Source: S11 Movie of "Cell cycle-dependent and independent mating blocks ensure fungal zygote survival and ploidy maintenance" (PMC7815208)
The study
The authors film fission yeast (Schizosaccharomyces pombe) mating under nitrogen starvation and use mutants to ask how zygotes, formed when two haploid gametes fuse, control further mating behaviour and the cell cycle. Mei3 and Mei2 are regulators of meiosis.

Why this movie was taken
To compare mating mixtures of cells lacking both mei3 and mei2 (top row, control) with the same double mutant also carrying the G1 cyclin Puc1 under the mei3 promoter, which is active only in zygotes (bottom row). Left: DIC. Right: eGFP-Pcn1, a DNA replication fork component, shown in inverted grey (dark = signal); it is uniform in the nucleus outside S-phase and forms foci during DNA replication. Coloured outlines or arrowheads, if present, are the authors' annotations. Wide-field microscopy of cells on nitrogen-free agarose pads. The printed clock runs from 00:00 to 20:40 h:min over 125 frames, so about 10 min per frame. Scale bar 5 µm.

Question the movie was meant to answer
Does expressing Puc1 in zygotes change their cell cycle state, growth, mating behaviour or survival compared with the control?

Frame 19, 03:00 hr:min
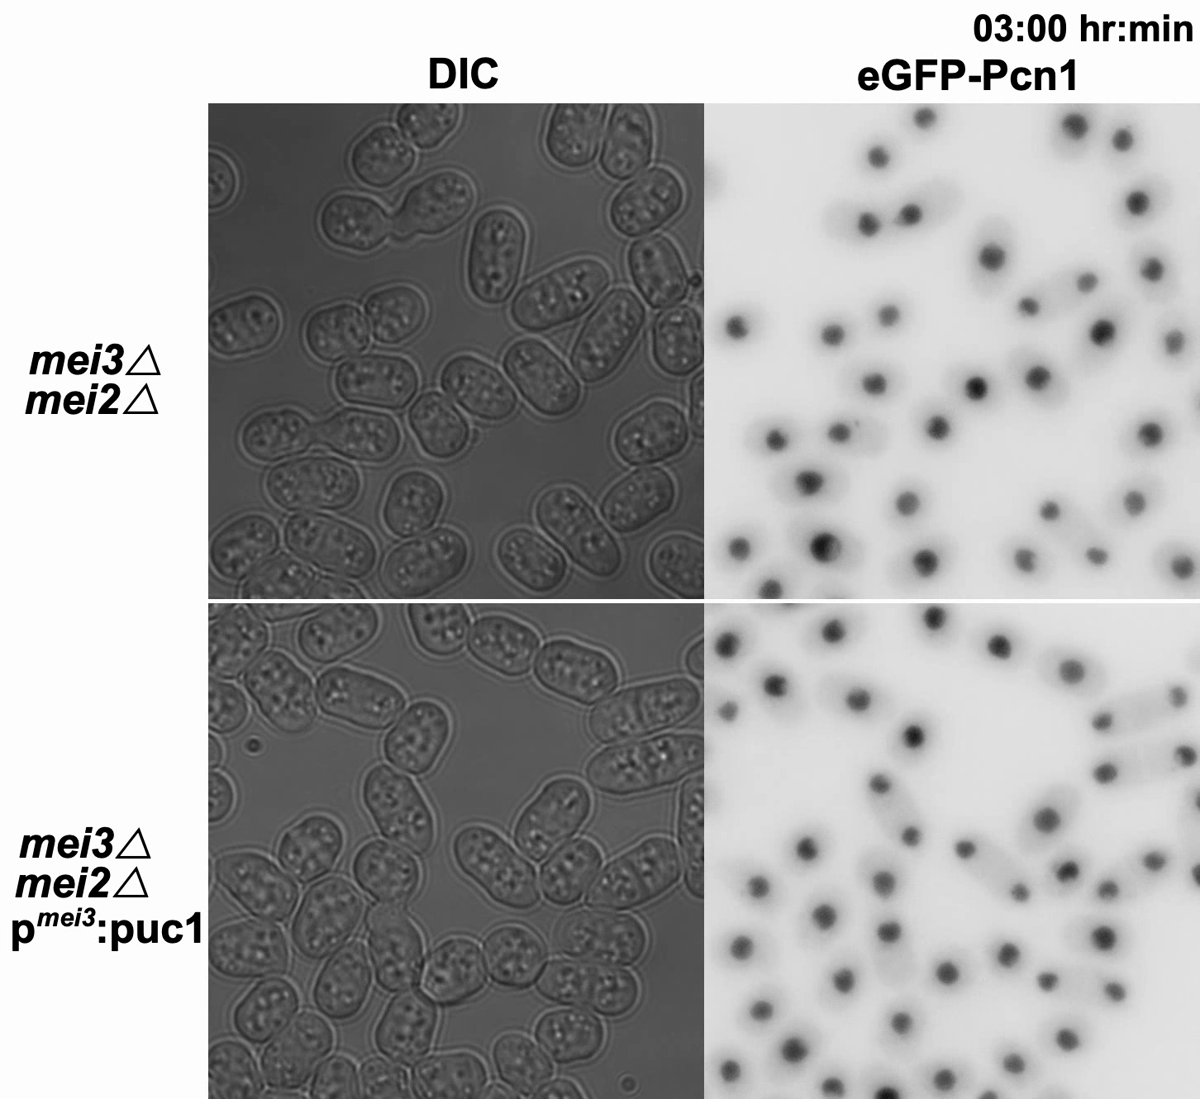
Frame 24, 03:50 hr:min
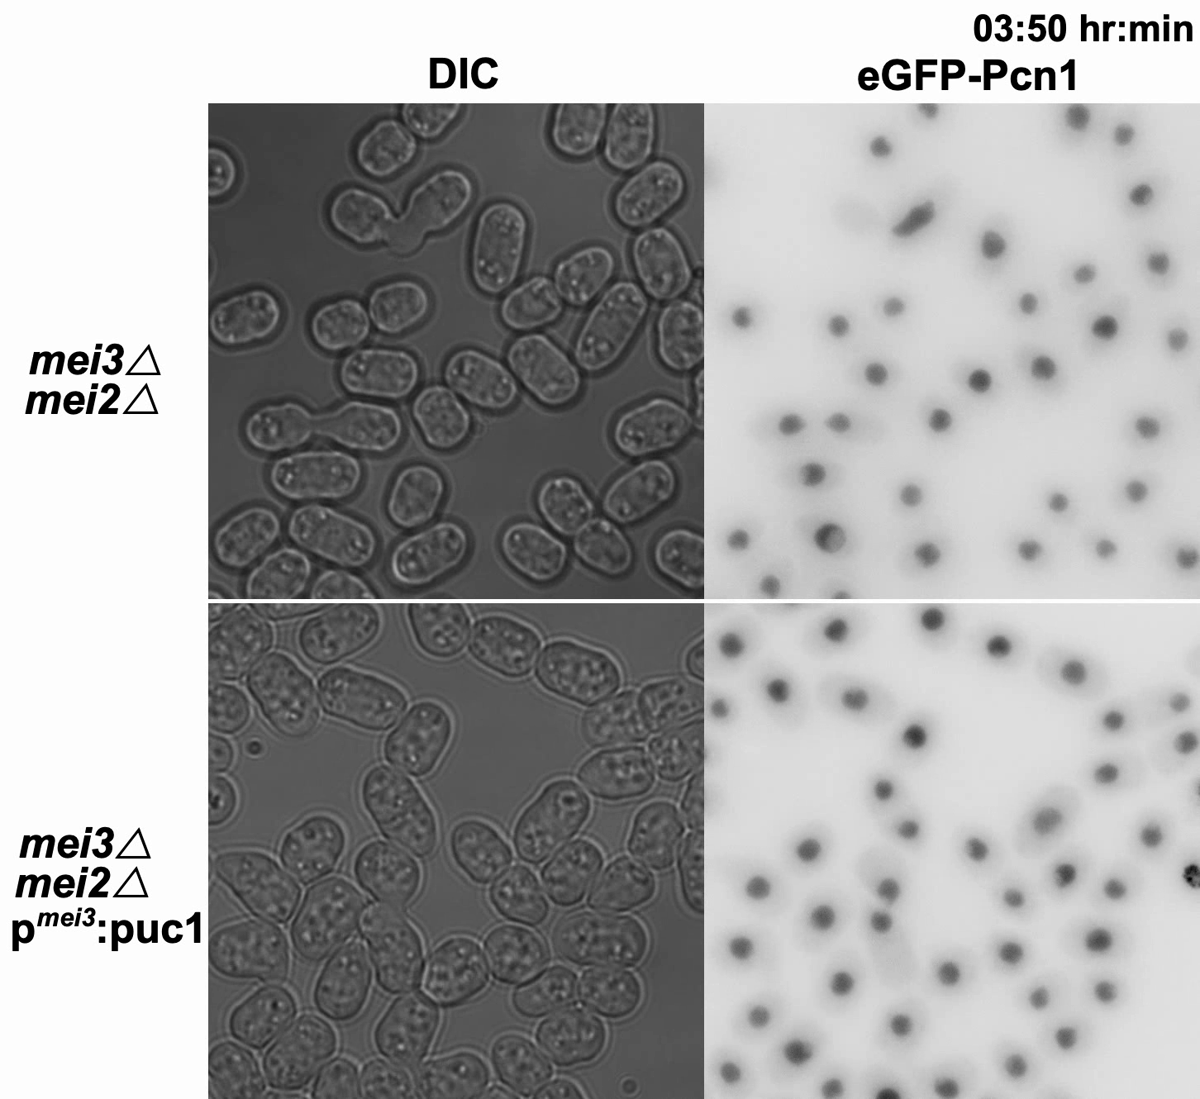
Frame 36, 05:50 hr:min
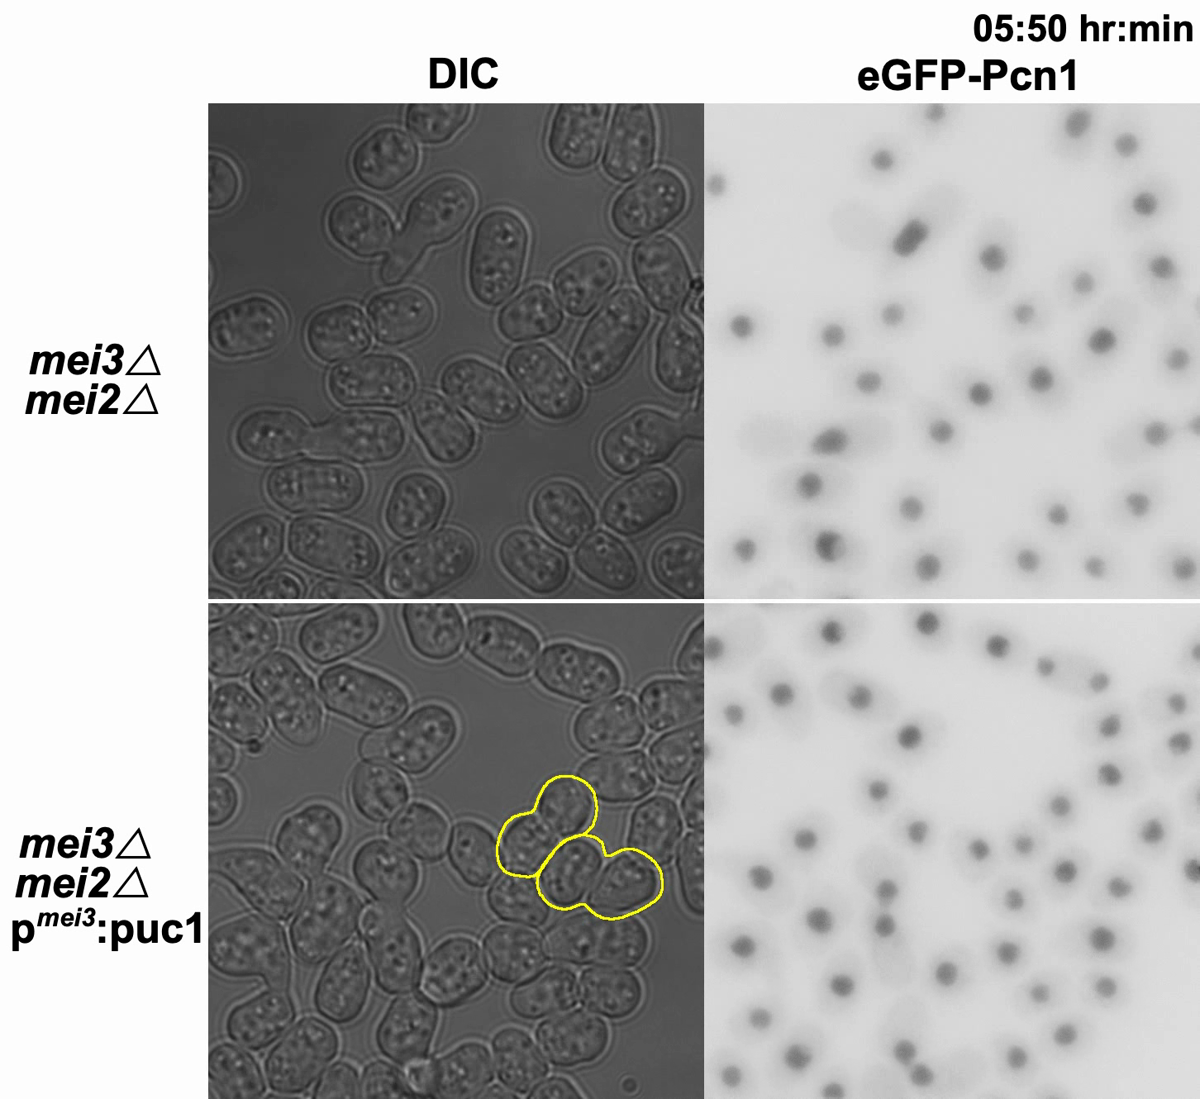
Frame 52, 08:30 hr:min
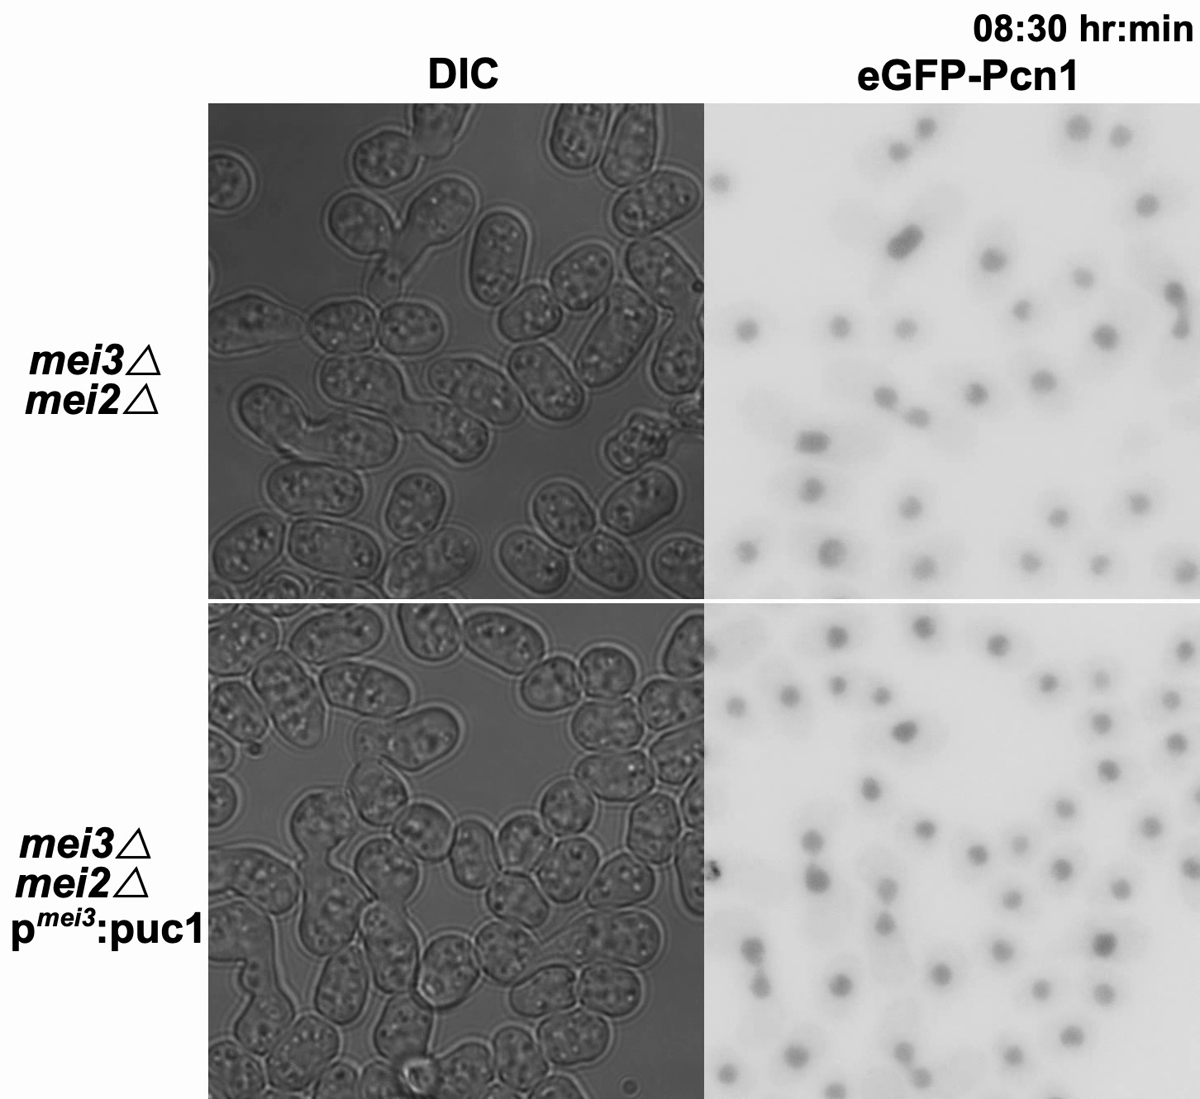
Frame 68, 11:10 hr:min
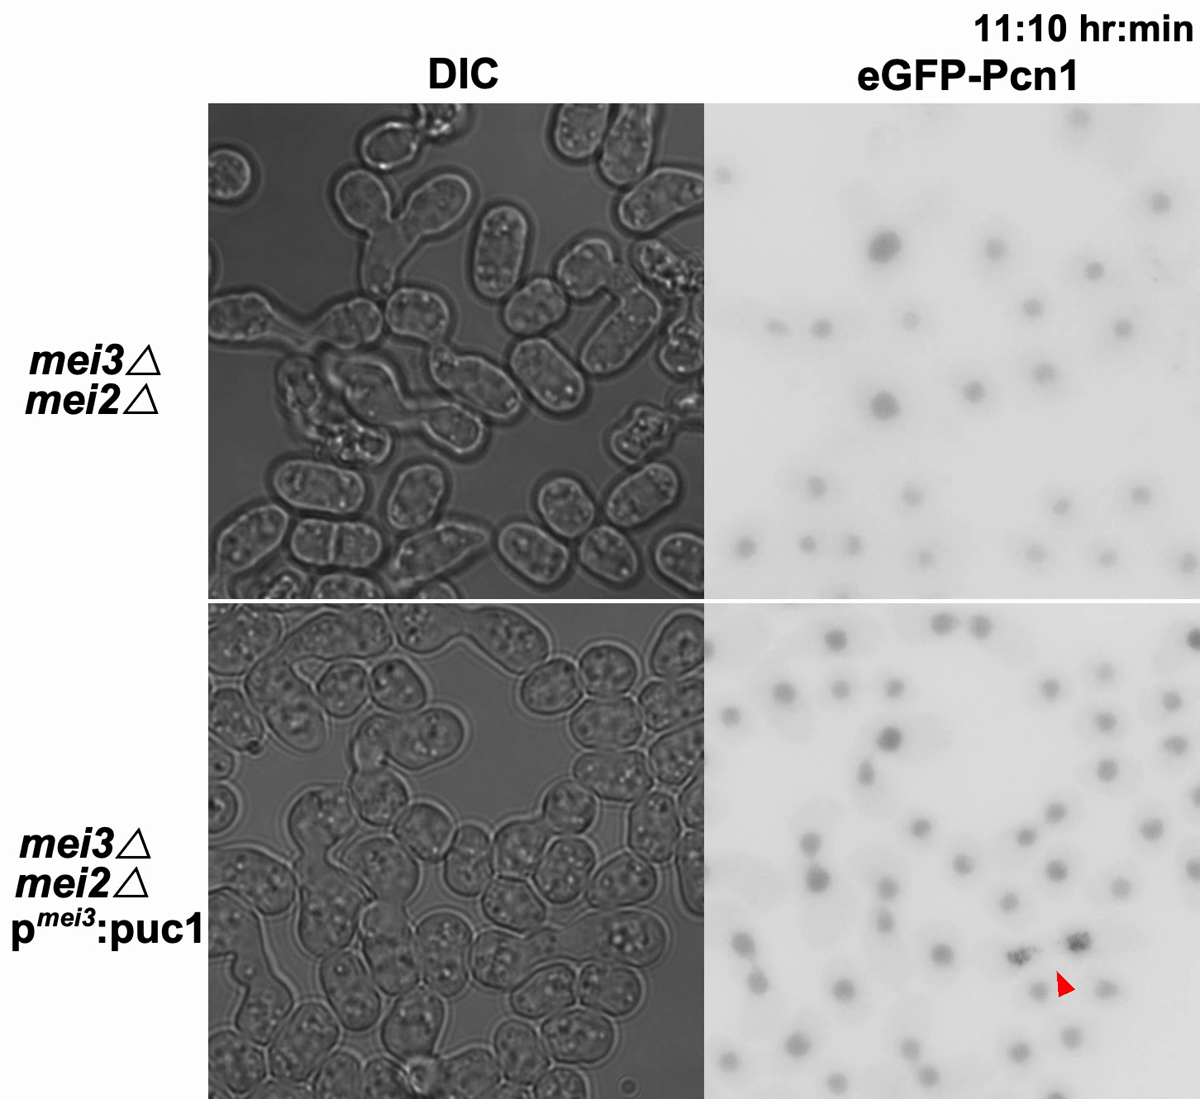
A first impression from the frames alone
Nuclear approach is normal but the nuclei stall before merging in the puc1 strain. Seen: at least eight puc1 pairs bring their nuclei together and then hold two distinct nuclei, the oldest for about 18 h, while several control pairs form one Pcn1 body within about 1-5 h. The stall affects pairs that show no S-phase, so it is not simply a result of replication. Inference: low Puc1-CDK activity too weak to trigger S-phase may still block envelope or SPB fusion, giving two thresholds for one cyclin. Karyogamy is known to occur normally in G1-arrested zygotes. One control pair and some other mei2-deleted zygotes also stay bilobed for hours, so the difference needs counting.

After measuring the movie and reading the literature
Extra cyclin leaves paired zygote nuclei unmerged
In one filmed field of fission yeast zygotes lacking two meiosis regulators and made to produce the cyclin Puc1, all eight close nuclear pairs stayed separate for 3.5 to 18 hours, while six of seven pairs in the same mutant without Puc1 came together into one body within five hours.

The tests that would settle cause, namely a CDK-dead Puc1, CDK inhibition, a second isolate, and SPB or envelope markers, cannot be run on these files. What follows is a difference between two filmed fields.

After two fission yeast gametes fuse, their nuclei are pulled together and join. I tracked all nuclei in both fields. In mei3Δ mei2Δ zygotes with zygotic Puc1, eight pairs make a fast approach and then stop with centres 2.2-3.6 µm apart. None of the eight merges in the 3.5 to 17.8 h that remain. In the control, six of seven pairs become one body within 1.2-4.7 h; the seventh was followed for only 2.2 h. Log-rank p is 0.0001 on times I scored by eye. The control is not clean: pair a stays bilobed for about 8 h, f is bilobed to the end, and d lyses while elongated. Counting only rounded nuclei, it is about four of seven against none of eight, p about 0.03 by hand. Some controls pause at the Puc1 plateau distance before merging.

Most stalled pairs show no replication foci, so replication is not the sole cause. The two marked S-phase zygotes replicate in two separate nuclei and end with four nuclear spots, one with a septum.

No other movie shows the Puc1 strain. In S9, three of five mei3Δ mei2Δ pairs clearly merge; one is too late and one leaves the field. All four mei3Δ pairs become one body, though one stays dumbbell-shaped. Without Puc1, five of five mei2Δ pairs in S9 hold doublets or dumbbells for hours. This makes a fault in one Puc1 isolate less likely, but also shows the stall is not unique to Puc1. It fits Mei3-driven CDK activity only loosely, since several of these pairs show no S-phase. The S10 mei2Δ S-phase zygote did become one body, and wild type starts S-phase before karyogamy and fuses.

So 'Puc1 impairs karyogamy' is likely, 'through CDK' is open, and 'two thresholds' is untested. Weaker pheromone output is equally possible, as Puc1 also lowers mating growth (S5C). A second mutation is not excluded. Pcn1 cannot show which step fails.

The paper shows stalled pairs in Fig 6C but does not mention them in the text I read. The nearest opened paper describes unfused nuclei in tht1, akr1 and sey1 mutants. New here is a similar picture after adding a cyclin; I found no earlier report in open papers.

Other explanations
1. Second-site mutation in isolate AV2589 (for example a karyogamy gene), about 20%. Strains differ on paper only at mei3 (kanMX deletion versus puc1::hphMX), but one isolate is listed and one field shown. mei2Δ stalls argue only mildly against.
2. Slow karyogamy common to zygotes lacking Mei2, with Puc1 only lengthening it or the fields differing by chance, about 10%. For: mei2Δ stalls, control a, f and g. Against: 0/8 against 6/7, and S9 mei3Δ mei2Δ merging.
3. Geometry: narrow necks from reduced growth, about 5-10%. Plausible for A, E, F; not for B, D, G, whose nuclei share one wide compartment.
4. Cells not really fused, about 3%. Necks open and nuclei jump from 60-100 to 40-50 px in a few frames; E is least certain, and there is no cytoplasmic mixing marker in this movie.
5. Optics: membranes or SPBs may already be joined (faint bridges in C, D, G). This limits the mechanism, not the difference.
6. Consequence of replication alone: rejected, as pairs without foci stall.

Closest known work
Nearest, opened: PMC9845910. akr1, tht1 and sey1 mutants hold juxtaposed unfused nuclei; the look is the same, but the cause is loss of fusion machinery and meiosis proceeds. What is left as new is the same look after adding a G1 cyclin in Mei2-less zygotes.
PMC7815208 (source, opened): same images, no karyogamy reading for Puc1.
PMC3673945 (opened): mal3Δ zygotes start meiosis before karyogamy ends; a microtubule defect.
PMC4411289 (opened): rem1Δ crs1Δ have no karyogamy defect; cyclin loss, not gain.
PMC5769579 (opened): more Puc1 lowers mating in a dose-dependent way; no karyogamy passage found.
PMC4291462, PMC10609895: search listing only; general nuclear fusion.
From memory, untested: budding yeast work on cell-cycle dependence of nuclear fusion, which would make this less surprising.

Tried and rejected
Replication as sole cause: rejected, pairs without foci stall. Unfused cells: mostly rejected from neck opening and nuclear jumps. Narrow neck as a general cause: rejected for B, D, G. Defocus and bleaching: two peaks are stable over 16 averaged frames, and the same tracking sees control merging. Strict Puc1 specificity: rejected, mei2Δ zygotes also hold doublets for hours. 'Envelope or SPB failure': cannot be told from Pcn1. WT and SMS timing (S8) was viewed, not measured.

